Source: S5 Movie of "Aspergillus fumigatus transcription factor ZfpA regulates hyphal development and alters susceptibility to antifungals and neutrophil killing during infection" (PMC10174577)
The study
The authors compare wild-type A. fumigatus with strains that lack or overexpress ZfpA, a zinc finger transcription factor. They test growth, behaviour in infected zebrafish larvae, encounters with human neutrophils, and response to antifungal drugs.

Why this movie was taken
It is the wild-type member of a set of three movies, one per strain, of germlings (young germinated spores) exposed to caspofungin, an echinocandin antifungal that acts on the fungal cell wall. The strain is WT CEA10 expressing RFP in the cytoplasm; the drug is at 1 µg/ml. There is one panel: a grey transmitted-light image with a magenta overlay, which is taken to be the cytoplasmic RFP (the caption does not name the colours). The authors use cytoplasmic RFP signal elsewhere as a sign that a germling is alive. No neutrophils are described in this movie. Images every 5 min; the printed clock runs from 0 to 460 min. Scale bar 50 µm.

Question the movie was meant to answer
How do the growth, shape and cytoplasmic RFP signal of a wild-type germling behave over time in caspofungin?

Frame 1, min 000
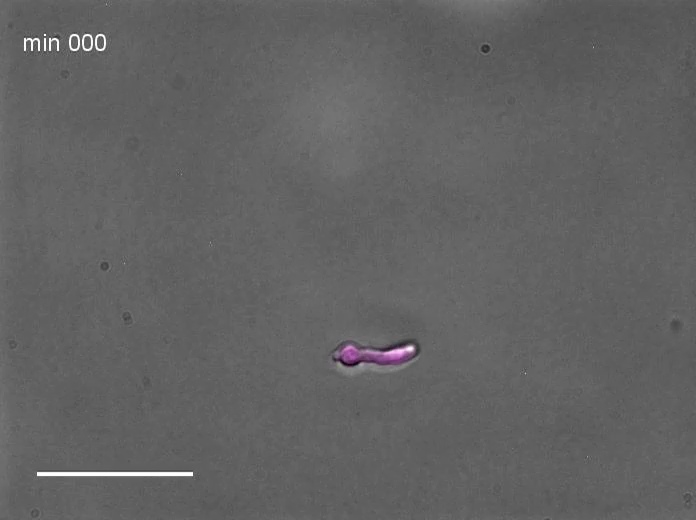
The organism is a single *Aspergillus fumigatus* germling: a swollen spore that has broken dormancy and sent out one germ tube, about 28 µm long in all, with the rounded conidium still obvious at its base. A germ tube normally lengthens only at its tip, where vesicles carried along the cytoskeleton deliver membrane and wall-building enzymes. One of these, the Fks1 glucan synthase, spins out β-1,3-glucan, which crosslinks with chitin into a wall strong enough to hold the cell's turgor pressure. Caspofungin inhibits that enzyme, so the newest wall, at the tip, should be the most vulnerable. In other work on *Aspergillus*, echinocandins tend to stunt hyphae and burst some tips rather than kill every compartment, and fungi can compensate by making more chitin. The movie asks which of these outcomes a wild-type cell shows.

At the start the germling looks intact and alive. RFP fills both the conidium and the germ tube, so the plasma membrane is holding in its cytoplasm, and the tube ends in a smooth, rounded apex with no leakage. The tube is somewhat wider toward its tip, which could be early drug effect or ordinary variation; one frame cannot tell. A small nub opposite the tube may be a second germination site, or just attached material.

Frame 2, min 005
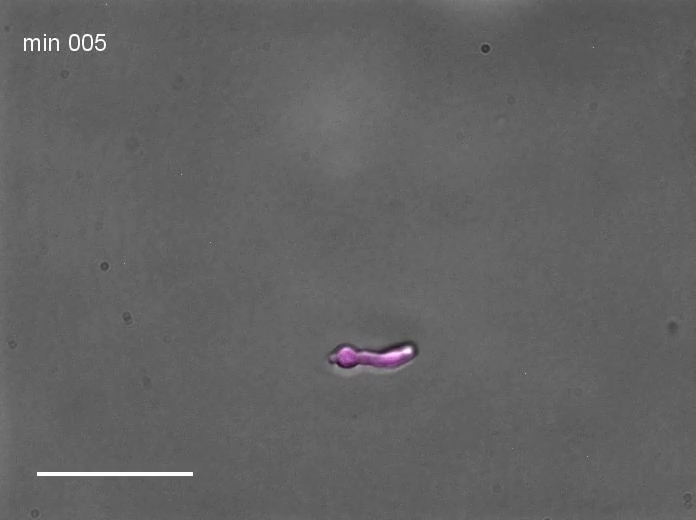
The germling holds steady over these five minutes: it stays intact and keeps its cytoplasm, with no measurable extension. RFP still fills both conidium and germ tube, and the apex remains smooth and rounded, so neither the older conidial wall nor the newer tip wall has given way to turgor. That fits how echinocandins work. Caspofungin stops new β-1,3-glucan from being made but does not dissolve glucan already in place, so damage should appear only as the tip tries to expand with poorly reinforced wall.

The lack of elongation does not yet show that growth is arrested, because a young germ tube might add only a micron or two in this time, close to what can be resolved here. The whole cell has drifted by about a micron, which is passive movement rather than growth. The small nub moved with the conidium, so it is attached, but whether it is a second germ tube remains open.

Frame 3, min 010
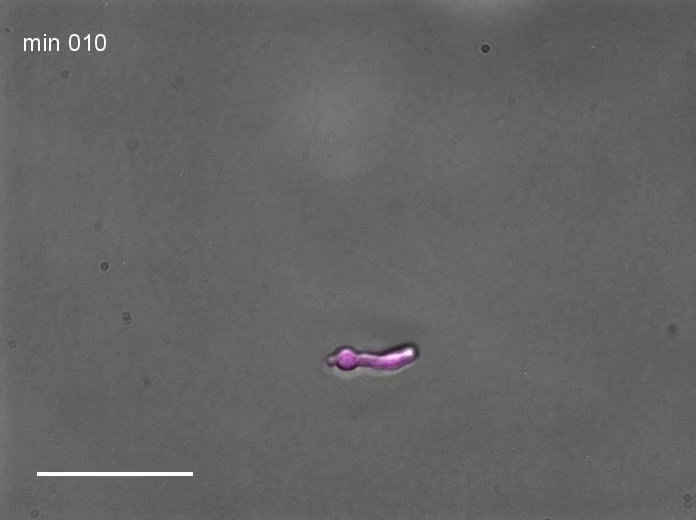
The germling may be starting to extend at its second pole. The nub opposite the germ tube now projects slightly farther from the conidium, by roughly 0.5 to 1 µm, while the conidium itself has barely moved. That favours a second germ tube over stuck debris, since debris would not lengthen. The change is near the limit of resolution, though, and a slight tilt could mimic it. RFP in the nub is faint at best, so its continuity with the cytoplasm is not yet shown.

The main tube's tip has advanced by half a micron at most, too little to call growth. If the nub is a new tube, the cell has set up a second polarity site and is probably pushing out wall there despite caspofungin; residual glucan synthesis or extra chitin could support it. Both the conidium and main tube keep their RFP and smooth outline, so there is still no sign of lysis.

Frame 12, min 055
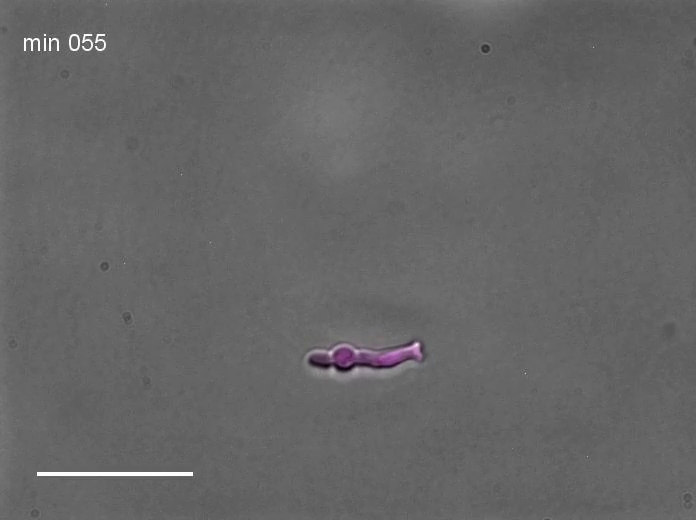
The germling is still growing under caspofungin, but its main tip has lost its single growth axis. The nub is now clearly a second germ tube: it lengthens steadily by about 5 µm over 45 minutes to a stout, round-ended cylinder, and weak RFP inside it suggests that cytoplasm from the conidium fills it. This confirms the tentative reading at 10 minutes.

The main tube gains only 2 to 3 µm. Its apex is still blunt at 40 minutes, then flares by 50, and by 55 has two short corners, like the start of a fork. Probably the growth site that concentrates secretory vesicles at one point has widened or split, so wall is being added in two directions. Short, heavily branched hyphae are typical of echinocandin-treated *Aspergillus*, although without an untreated control the drug's role is inferred.

RFP remains in the conidium and main tube, with no visible leakage or collapse, so the new wall is holding turgor so far. The darker look of the second tube may partly reflect a focus change.

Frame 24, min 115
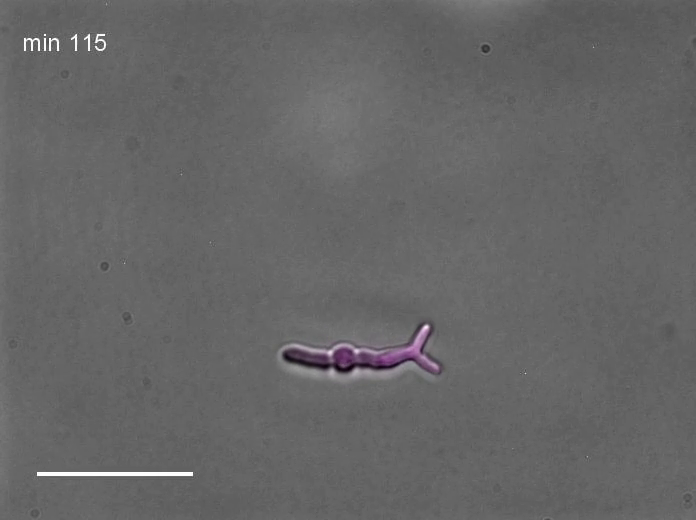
The germling has turned its flared tip into a true fork and is now extending from three apices despite caspofungin. The two corners seen at 55 minutes become separate branches, with the upper one leading at first and the lower one catching up by about 95 minutes. Each adds roughly 6 to 7 µm over the hour and is narrower than the parent tube. This favours a split of the original growth site over swelling of a weak apex: probably two vesicle-supply centres now compete for, and share, the same secretory traffic.

The second germ tube gains about 8 µm, roughly doubling its length, and stays straight with one rounded tip, so drug exposure has not made every apex fork. Combined extension is faster than before, so wall synthesis is sustaining growth, perhaps with compensatory chitin. RFP extends into both branches and remains in the conidium, weaker in the second tube, so there is no sign of lysis.

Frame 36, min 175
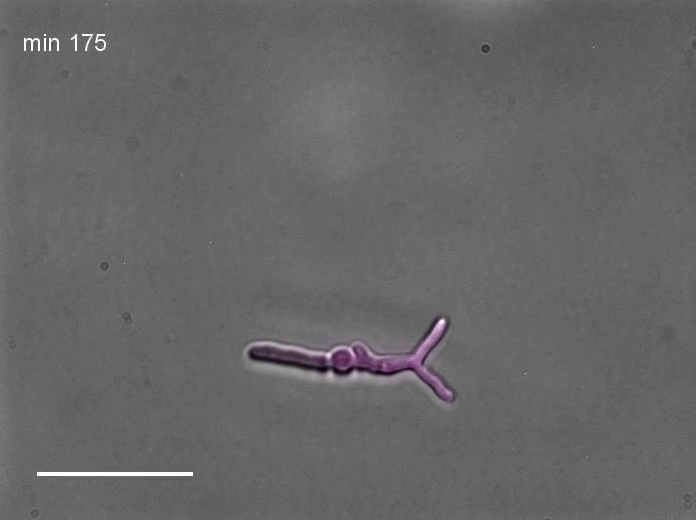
The germling keeps all three tips growing under caspofungin and opens what looks like a fourth growth site. The second germ tube is now the fastest, adding about 11 µm at a fairly steady rate while staying straight and unforked. The two fork branches gain roughly 6 to 7 µm each and remain nearly matched, which fits two apices sharing one supply of vesicles. The stem between conidium and fork barely lengthens, so extension remains apical.

Beside the conidium, the base of the main tube rounds out by about 145 minutes and then projects sideways by 175. This is probably a lateral branch emerging, meaning the cell has re-established polarity in older wall. Local yielding of weakened wall to turgor is the alternative; continued elongation into a tube would favour a branch.

RFP fills the fork branches and bulge and remains weaker in the second tube, with no leakage or collapse. At this stage, the drug has neither stopped growth nor visibly killed any part of the cell.

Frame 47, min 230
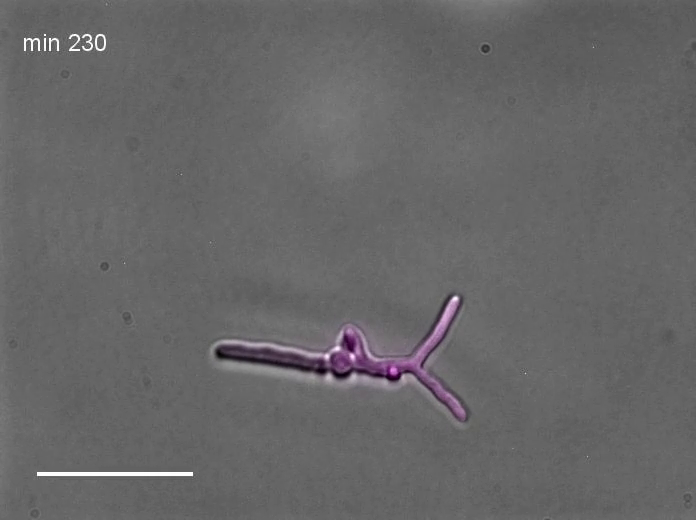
The germling commits its fourth growth site to a lateral branch and keeps extending under caspofungin. The bulge beside the conidium becomes a blunt projection about 6 µm longer than before. Sustained outgrowth favours renewed polarity over passive yielding of weak wall, as the last note predicted. The second germ tube still leads, adding about 10 µm, while the fork branches gain roughly 8 µm each and stay matched. The stem barely lengthens, so growth remains apical, and adding a branch has not visibly starved the other tips.

A compact RFP focus also develops in the stem just behind the fork, faint by 210 minutes and bright and rounded by 230. It may be another branch emerging toward or away from the viewer, which would stack more cytoplasm along the light path. RFP gathered in an aggregate or vacuole, or a bulge through weakened wall, is also possible. The faint glow around the stem is probably out-of-focus light, since RFP persists inside and nothing collapses.

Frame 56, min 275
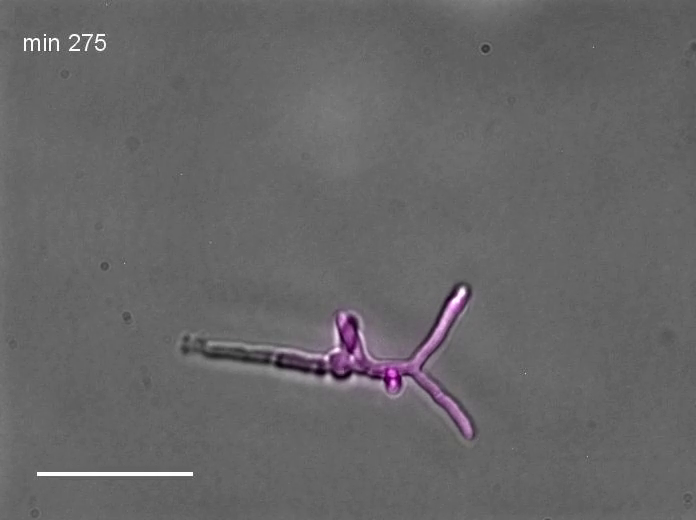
The germling loses its fastest-growing tip to lysis but confines the damage to one end. The second germ tube extends about 6 µm by 260 minutes, then at 265 its distal 20 to 25 µm is a pale, RFP-free shell with granular material beyond the open end. Probably turgor burst glucan-poor wall at the apex and expelled the cytoplasm, as expected if caspofungin makes growing tips most vulnerable.

RFP stops sharply partway along the tube, while the stretch next to the conidium keeps its signal through 275. Most likely a septum lies there and a Woronin body plugged its pore, as in other injured *Aspergillus* hyphae, though neither is resolved here.

The rest of the cell survives. Over the interval the fork branches gain roughly 4 to 7 µm. The lateral branch lengthens and shows two tips from about 260 minutes, either by splitting or because a second branch lies across the first. The RFP focus behind the fork becomes a short, round-ended projection, favouring a new branch over an internal aggregate, although a bulge through weakened wall remains possible.

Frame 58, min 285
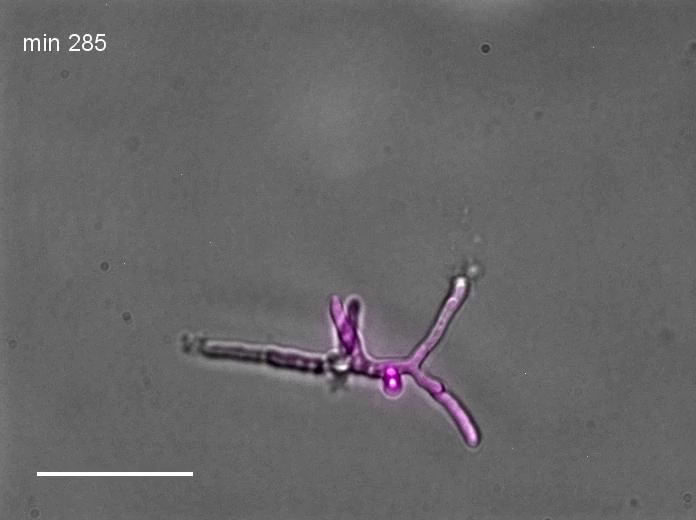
The germling now loses two more regions to lysis within five minutes, so damage is no longer confined to one end. Between 280 and 285 minutes, the conidium loses its RFP and rounded outline and granular material appears beside it, while the upper fork branch releases particles at its tip. That branch's RFP weakens and turns uneven, as if cytoplasm has escaped but some remains. The conidium's failure shows that older regions are vulnerable too, perhaps where wall was being remodelled.

The lower fork branch fares differently: beyond a sharp boundary, where a faint crossline was visible earlier, its end stays smooth and rich in RFP. Probably a plugged septum shields it from pressure loss. The paired lateral tips and short projection also keep RFP. Their tips and the lower one shift outward by several microns, too abruptly for their previous growth rate; mechanical recoil or tilt after rupture probably contributes.

In the second germ tube, the surviving compartment stays full although the conidium beside it is dead. Its outer boundary jumps about 3 µm into the emptied shell, and faint RFP becomes detectable along that shell for the first time since its lysis, the first hint that the burst end may be refilling.

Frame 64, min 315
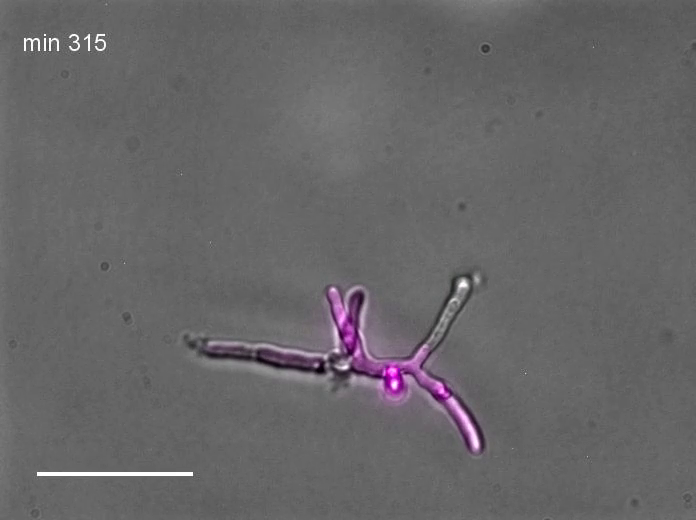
The germling stops the spread of lysis and begins to restore RFP to a compartment that had burst. The upper fork branch fades through about 300 minutes to an RFP-free shell, so the cytoplasm left at 285 was lost too. Its loss ends sharply just beyond the fork, where a plugged septum probably protects the stem. The stem keeps its RFP although the conidium beside it has failed, suggesting a seal on that side as well.

In the burst second germ tube, RFP returns along the whole shell, reaching about half the brightness of the surviving compartment by 300 minutes and somewhat more by 315. Because it rises, it is not residue left by lysis. A pale gap separates this signal from the surviving compartment, whose boundary advances about 3 to 4 µm. Two known responses of caspofungin-treated *A. fumigatus* fit: intrahyphal growth, with a thin new hypha running ahead inside the dead wall, or resuscitation, in which a lysed tip repairs itself and recovers its cytoplasm (PMC12884456). The speed and the pale gap leave both open.

The lower fork tip and paired lateral tips each gain about 2 to 3 µm, and the RFP-rich bead at the lower septum brightens, perhaps as another growth site.

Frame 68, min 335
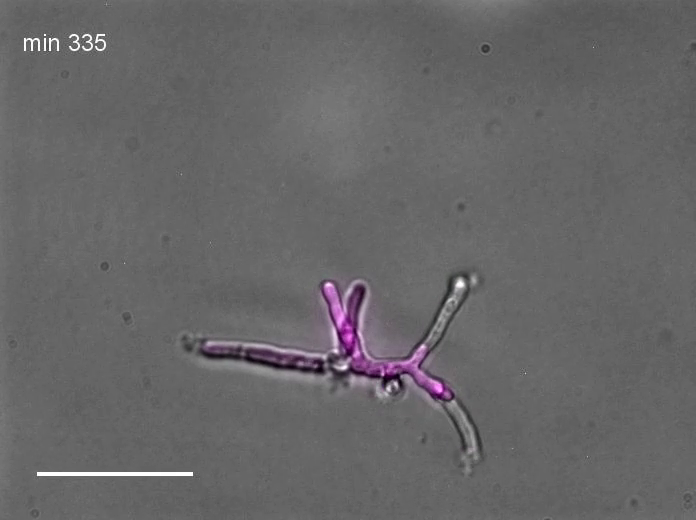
The germling loses two more actively growing parts to lysis, but the stem survives because each breach is sealed off. Between 330 and 335 minutes, the lower fork branch beyond its septum becomes an RFP-free shell with debris at the tip, and the bright projection behind the fork collapses to a small empty remnant. The branch had gained only about 1 µm in the preceding 15 minutes, so slowing did not protect it. Both probably failed where new, glucan-poor wall met turgor; one loss could have mechanically triggered the other.

The boundary that shielded the lower branch at 285 now works the other way: RFP stays behind it in a rounded end that bulges slightly into the shell, as expected if a plugged septum holds turgor. A plug at the projection's neck is also likely, although patchier RFP in the stem there hints at some injury.

The paired lateral tips stay intact, gaining about 1 to 2 µm. RFP in the second tube's old shell climbs to about four fifths of the level in the living compartment, and the pale gap between them keeps moving outward, by about 3 µm. The burst end is therefore recovering cytoplasm, whether by intrahyphal regrowth or by repair and refilling of the old tip.

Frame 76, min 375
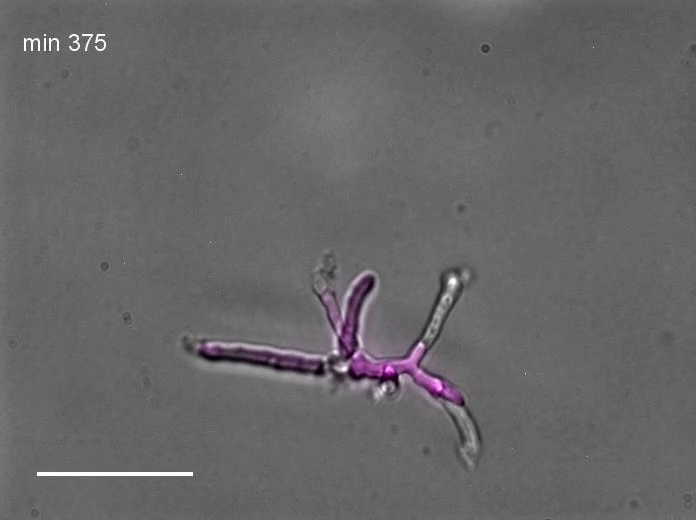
The germling regrows from its surviving compartments, then loses another active tip to lysis. One of the paired lateral branches lengthens by about 4 µm through 370 minutes, then bursts by 375: granular material lies beyond its end, and dim RFP remains in the narrowed stalk, so cytoplasm has escaped but has not fully drained. Turgor probably broke newly made, glucan-poor wall. Its twin, also about 4 to 5 µm longer and slightly stouter, stays intact and RFP-filled, so the two are probably separated by a plugged septum; so is the stem.

At the lower septum, the rounded RFP-rich end pushes out steadily by about 5 µm. It now diverges from the dead shell rather than following it, so my earlier reading of a bulge into the shell should give way to a probable new branch emerging beside it. The RFP focus at the lost projection's neck grows brighter and rounder, perhaps another growth site or pooled cytoplasm.

The second tube completes its refilling: the pale gap closes by about 350 minutes, leaving RFP continuous from the conidium end to the old broken mouth inside a smooth, dark-edged outline that suggests restored turgor. Its outer end gains 1 µm at most.

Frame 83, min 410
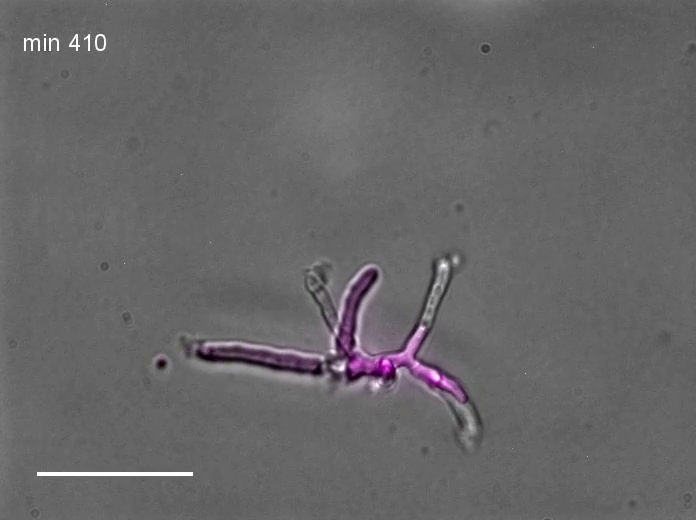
The germling keeps its remaining compartments alive and starts regrowing into a second dead shell, while one recovering end sheds cytoplasm. The burst lateral branch loses nearly all its dim RFP by 380 minutes, completing its lysis. Its empty stalk can now be followed across its twin almost to the stem, so the pair were probably two overlapping branches rather than one forked tip. The twin stays RFP-filled and gains about 1 to 2 µm at most.

In the upper fork, the RFP front moves about 2 µm beyond its old boundary into the emptied shell. The shell keeps its length, so tilt does not explain this; a new tip is probably growing inside the dead wall from a plugged septum. The new branch at the lower septum lengthens by about 2 µm.

In the second tube, a small RFP-containing bleb appears beyond the surviving cytoplasm from about 380 minutes, loosens by 405 and lies free as a round body several microns away at 410. The tube keeps its RFP and its length. Probably poorly reinforced wall at the old mouth let it bulge, pinch off and reseal; the retained RFP suggests that the body is membrane-bound. The RFP focus at the lost projection's neck grows larger and brighter, still consistent with renewed growth or pooled cytoplasm.

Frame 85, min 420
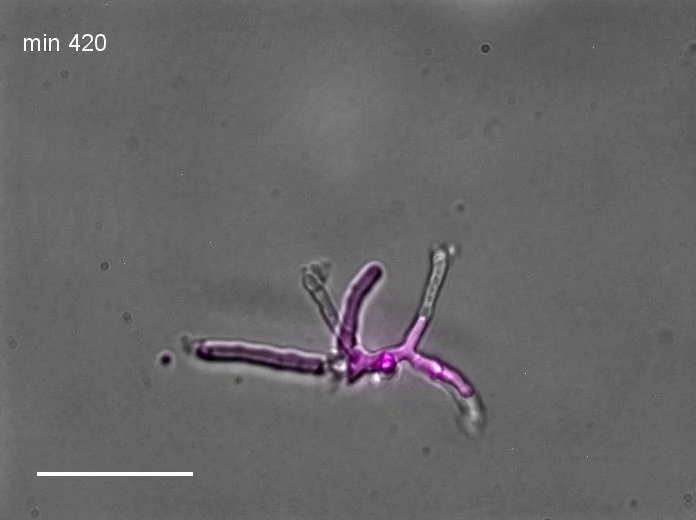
The germling is regrowing from several sites, and no further compartment lyses over these ten minutes. Growth is clearest in the upper fork, where the RFP front advances a further 2 µm or so into the dead shell. The dead parts swing by several microns as the cell tilts, but the shell's own length hardly changes, so the advance is real and fits intrahyphal growth from behind a plugged septum. The new branch at the lower septum gains about 1 µm.

The stem also pushes out a small, pointed projection beside the dead conidium, with RFP in its base. The corner was already rounded by 410 and the tilt exposes it better, so whether it is a new branch or yielding wall is not yet clear.

The stem, second tube and lateral branch keep their RFP and outlines, so the seals against the emptied shells are holding. The lateral branch and second tube show no clear extension, which may reflect depleted resources or drug-limited wall assembly. The body shed from the second tube drifts to and fro without dispersing, which confirms that it is detached and supports its being membrane-bound. The RFP focus in the stem stays bright and rounded without lengthening, so a new branch there remains unproven.

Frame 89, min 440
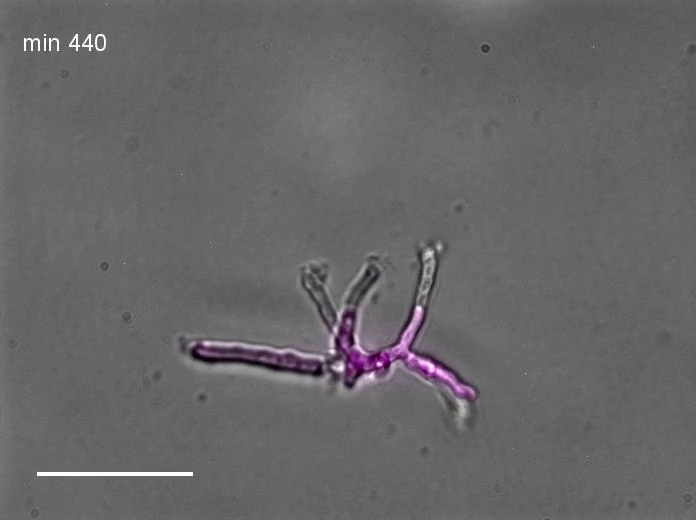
The germling loses its surviving lateral branch between 435 and 440 minutes while regrowth continues elsewhere. The branch bursts with little extension beforehand: its distal 15 to 17 µm becomes an RFP-free shell with debris at the tip, again showing that slowing does not protect a weak apex. RFP persists behind a fairly sharp boundary midway along the branch, probably at a plugged septum, but the retained cytoplasm looks granular.

The RFP focus in the stem shrinks and dims at the same step, and the stem becomes patchier. Cytoplasm probably surged toward the breach before sealing, so the stem was less isolated from this branch than I suggested at 375 minutes. The focus's sudden loss favours pooled cytoplasm or a weak bulge over a growing branch.

In the upper fork, RFP advances about 3 µm into the dead shell, supporting intrahyphal growth, and the new branch at the lower septum gains about 3 µm, diverging clearly from its dead shell. The projection beside the dead conidium lengthens by roughly 1 to 2 µm, which favours a new branch. The second tube's rounded end gains about 1 to 2 µm, so that recovered tip is growing slowly again.

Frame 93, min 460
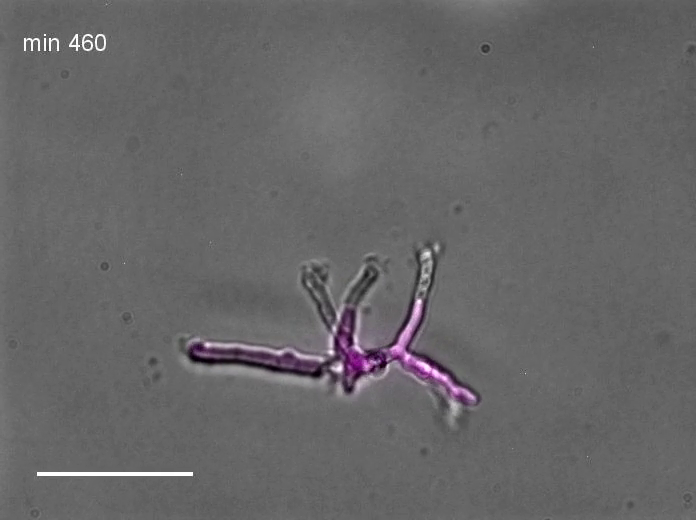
The germling ends the movie injured but alive: no further compartment bursts, and four sites are still advancing. RFP moves another 2 µm or so into the upper fork's shell while the dead tip stays nearly fixed, strengthening the case for intrahyphal growth from a plugged septum. The branch at the lower septum gains about 2 µm. The projection beside the dead conidium adds roughly 1 to 2 µm and now looks like a short, round-ended branch with RFP in its base. The second tube's rounded end creeps forward by about 1 µm at most, and a small side bump on it becomes clearer, either a branch starting or weak wall yielding.

The middle of the stem declines gradually. Its RFP focus dwindles and the segment becomes dark and granular, probably from vacuolation or dying cytoplasm after the last rupture, although RFP remains on both sides. The lateral branch's stump holds its boundary and its RFP looks more even, so its seal is working.

Overall, this wild-type germling was not stopped outright by caspofungin: tips repeatedly grew and lysed, while sealed compartments survived to regrow.

